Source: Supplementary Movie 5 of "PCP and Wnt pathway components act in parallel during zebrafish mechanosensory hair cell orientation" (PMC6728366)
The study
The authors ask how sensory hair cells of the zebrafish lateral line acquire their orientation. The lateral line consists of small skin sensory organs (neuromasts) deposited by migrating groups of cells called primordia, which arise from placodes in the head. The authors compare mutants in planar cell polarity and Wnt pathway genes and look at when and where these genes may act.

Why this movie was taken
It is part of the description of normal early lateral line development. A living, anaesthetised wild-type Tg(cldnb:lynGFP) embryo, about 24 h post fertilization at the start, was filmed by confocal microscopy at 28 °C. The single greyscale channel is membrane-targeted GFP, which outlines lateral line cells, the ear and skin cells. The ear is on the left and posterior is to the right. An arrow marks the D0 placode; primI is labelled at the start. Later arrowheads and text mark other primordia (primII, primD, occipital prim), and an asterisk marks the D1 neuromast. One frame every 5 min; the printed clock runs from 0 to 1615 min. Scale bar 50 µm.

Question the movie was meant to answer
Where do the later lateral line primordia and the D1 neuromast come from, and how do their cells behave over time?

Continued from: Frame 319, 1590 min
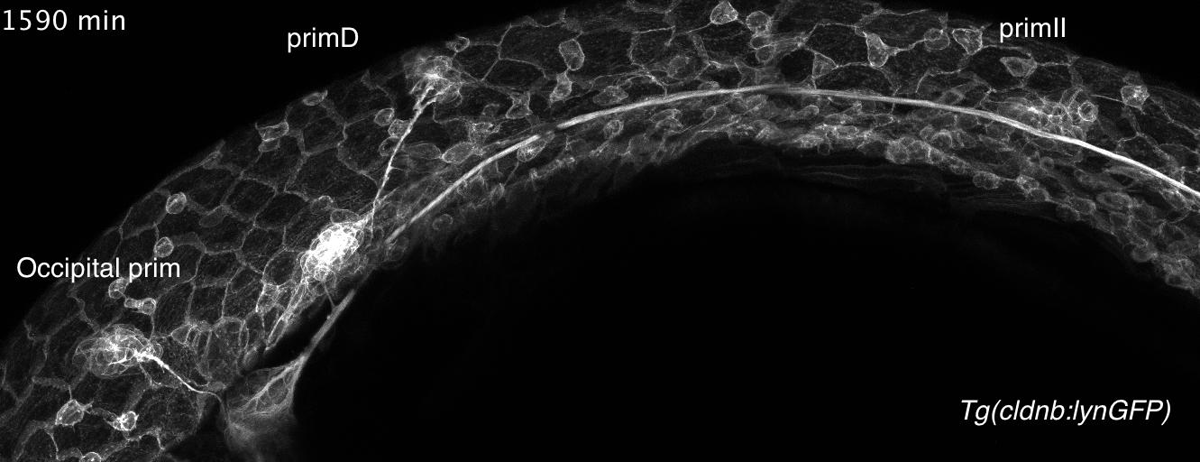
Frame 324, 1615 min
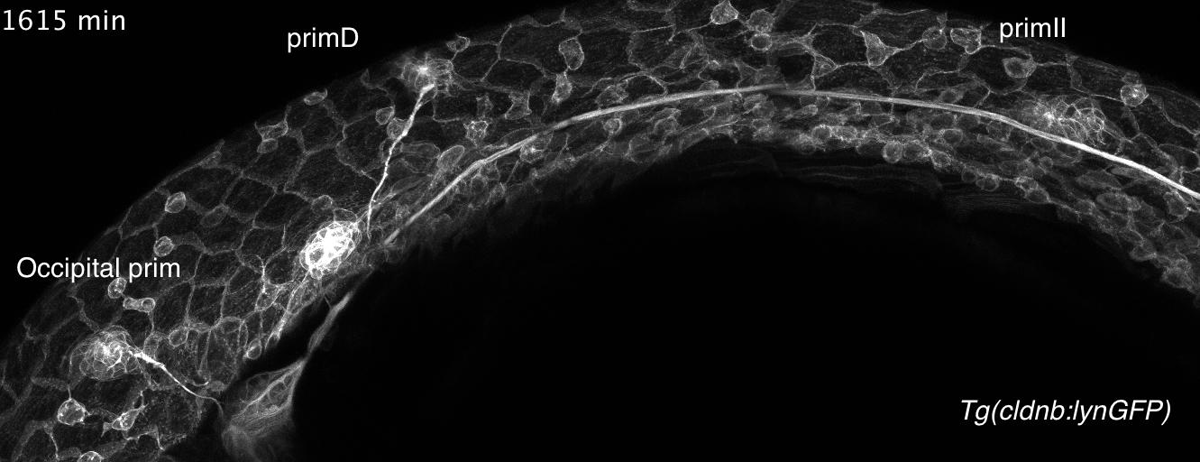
The later groups are tightening into rosette-like clusters while still connected to their probable nerves. The occipital primordium rounds up from its flattened oval as it edges headward, and by 1600–1615 min its membranes radiate from a central focus, as expected if cells are constricting their apices together. Its process stays anchored near the probable ganglion, while the branches within the group rearrange or become harder to see.

PrimII advances tailward and again fans its membranes from a focus near its rear, so rosette assembly is probably resuming. It still leaves no neuromast. PrimD moves about another 5 µm dorsally and headward; its membranes now radiate from a single sharp focus, with the thick end of the process beside it.

D1 stays in place and becomes rounder, with a ring of outlined cells around its dense core, consistent with neuromast maturation; hair cells cannot be identified with this marker.

Overall, the movie supports D1, primII and primD arising from the D0 region. The occipital primordium begins with cells that divide against the strand near the ear, but the movie does not show whether these founders came from D0.

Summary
Lateral line placodes release cohesive epithelial groups that crawl beneath the skin and gather into rosettes, the precursors of neuromasts. PrimI travels at about 65 µm per hour and leaves the field by about 150 min, depositing no rosette here and leaving a strongly lynGFP-positive strand, probably interneuromast cells and nerve. The D0 cells, already present at the start, stay behind and become denser by 435 min, with repeated divisions. The occipital primordium starts nearer the ear: a cell against the strand divides at 445 min, a cluster is clear by about 515–570 min, and it appears to gain cells from the strand side until about 1045 min. D1 condenses among the D0 cells from about 570–640 min. The remaining D0 cells assemble from 865 min, extend a tailward tongue from about 980–1050 min, and separate by 1165 min into primII along the strand and primD dorsally. PrimII then migrates tailward, alternately elongating and gathering, at about 25 µm per hour between 1390 and 1590 min, while primD remains a loose mesh until it compacts by 1475 min, shifts dorsally and headward, and forms a rosette-like focus by 1615 min. The occipital primordium rounds up by 1165 min and moves headward. D1 slides about 70 µm headward past stationary skin by 1250 min, then settles. Probable axons link primD and the occipital primordium to deeper lateral line tissue.

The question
The movie answers the question partly. D1, primII and primD emerge within the D0 region: it condenses by 435 min, D1 appears by 640, the reserve extends and divides at 1050–1165, and the groups are far apart by 1390–1615. Their cells behave differently: D1 assembles a rosette against the strand and shifts headward, partly with deeper tissue, before settling; primII migrates tailward; and primD lingers before moving dorsally. The occipital founders can be followed from a division against the strand at 445 min, and a chain of cells links the group to the strand at 725–1050 min, but whether those founders belonged to D0 was not traced. Uniform membrane labelling cannot exclude a primI contribution to D1 or establish lineage; photoconverting D0 cells would.

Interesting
First, bright processes to primD and the occipital primordium lengthen as these groups move. The primD process is present from about 1145 min, when primD first gathers, and grows from about 20 to 75 µm by 1615 min; near its end it forks among primD cells. The primordia may tow sensory axons; primI is known to guide pioneer axons (PMC6718271). I am fairly confident that these are axons, less so about towing. A neuronal reporter and laser cutting of the process would test both.

Second, converging membranes in primD (1165–1270 min) and primII (1390–1475 min) open again before focusing later. Rosettes may be reversible until FGF signalling or apical constriction stabilises them. My confidence is moderate, since tilt or focus could mimic this. Imaging apical markers such as ZO-1 and myosin, with FGF inhibition, would help.

Third, small rounded or angular lynGFP-positive cells become more numerous among the large skin cells, from about 435 min onward. Some crawl and divide: one leaves the D0 margin at about 335 min, moves dorsally and divides at 405 min. They could be ionocyte precursors, emigrating placodal cells or another intercalating type. The increase is clear, but the identity is uncertain, and some "rounded" cells I linked to primordium division may belong here. Ionocyte and nuclear reporters would distinguish them.

